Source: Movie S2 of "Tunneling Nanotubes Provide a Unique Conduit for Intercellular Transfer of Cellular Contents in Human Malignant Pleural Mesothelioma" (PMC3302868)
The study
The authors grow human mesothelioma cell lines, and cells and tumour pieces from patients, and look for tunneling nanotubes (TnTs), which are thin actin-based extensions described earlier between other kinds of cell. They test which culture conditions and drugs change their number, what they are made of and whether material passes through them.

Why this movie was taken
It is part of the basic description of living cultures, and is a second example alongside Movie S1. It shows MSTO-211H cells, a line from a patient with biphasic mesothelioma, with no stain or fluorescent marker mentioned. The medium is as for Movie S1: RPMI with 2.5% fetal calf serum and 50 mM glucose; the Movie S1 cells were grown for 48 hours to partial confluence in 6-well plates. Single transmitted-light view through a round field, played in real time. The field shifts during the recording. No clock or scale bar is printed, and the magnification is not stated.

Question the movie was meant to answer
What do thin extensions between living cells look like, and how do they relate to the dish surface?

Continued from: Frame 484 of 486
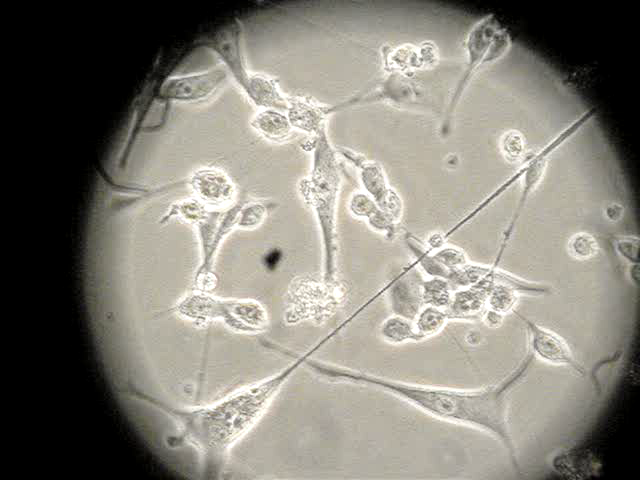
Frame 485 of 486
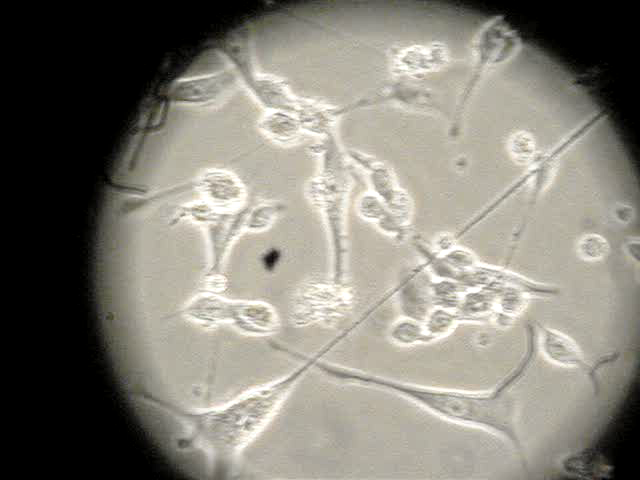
The mesothelioma cells do not visibly remodel between these adjacent frames; the dish simply carries them sideways together, and the bridge stays straight and unbroken between the tapered cell and the rim. Its slightly softer line, and the weakening of the steep beaded thread from the small spindle cell to the cluster, fit motion blur, since vesicles in the rounded cells smear along the same direction. The granular mass travels with its process tip this time, as loose, tethered material could during a small movement.

The thread from the large rounded cell to the neighbouring group reappears within this one frame, too fast for regrowth, so its near disappearance at frame 484 is weak evidence about height and probably owed much to video quality.

The dark rod stays put as the small spindle cell moves off it, and the hooked line likewise separates from the flat upper cell. This confirms that neither is a cell extension.

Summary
MSTO-211H mesothelioma cells grow here as spread spindle cells and taller rounded cells. One broad, vesicle-rich tapered cell narrows into a long strand that reaches a rounded pair, passing over the spindle cell's arm, the central cluster's corner and a small spindle cell. No clock is shown, so times are frame numbers. With focus near the dish, the strand is a pale double edge toward the pair (frame 1) and doubles along most of its length by frame 55. As focus rises, it closes into a dark line (frames 116–119), still doubled near the pair. It doubles again near the dish (frame 355) and closes by frames 415–419. Fast dish movements come at about frames 149–164, 173–178, 196–202, 217–224, 250–257, 289–296 and 439–445. The strand survives them all. After the larger ones it bows sideways and swings about its resting line roughly every ten frames, most clearly from frame 257, while the cells and a thread near the dish stay put. No extension convincingly grows or retracts, as expected in a short real-time recording.

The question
Mostly answered for form. The clearest thin extension is a long, unbranched bridge spanning about fifteen rounded-cell widths. Two independent signs show that it is not attached to the dish along its length: flat cells and the strand sharpen at opposite focal settings, and its middle swings after the dish stops while its ends hold. The end near the rounded pair closes last and is about twice as wide at best focus, so the strand probably slopes upward and also thickens there. Ordinary arms focus with the dish, and the arms checked do not swing. Tunneling nanotubes elsewhere hover above the substrate and are usually 50–700 nm wide (PMC6997949); with no scale bar this strand cannot be placed in that range. Actin content, an open channel and transport are not shown. It is a tunneling nanotube-like form, not proven nanotube function. Shorter threads have less certain heights and ends.

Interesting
First, the bridge spans many cell widths and passes intervening cells without a visible kink. Nanotubes can form by outgrowth or as a tether left when cells separate (PMC6997949); which happened here is unseen, and light contact with the cells it crosses is not excluded. Time-lapse over hours with membrane and actin labels would test this.

Second, the bridge bows by at most about a hundredth of its length in flow that throws the granular mass about. Tension with firm end anchorage is likely, but its source is unknown. Measuring the bow in a known flow, or recoil after laser cutting, with and without actin or microtubule drugs, would test it.

Third, the granular mass swings in step with the bridge yet returns to one process tip, where small rounded bodies stay put. It could be a dying cell tethered to a living neighbour, or that cell's own fragmenting end. Tethering is fairly sure; identity is not. Annexin V, a viability dye and a membrane label would distinguish these.

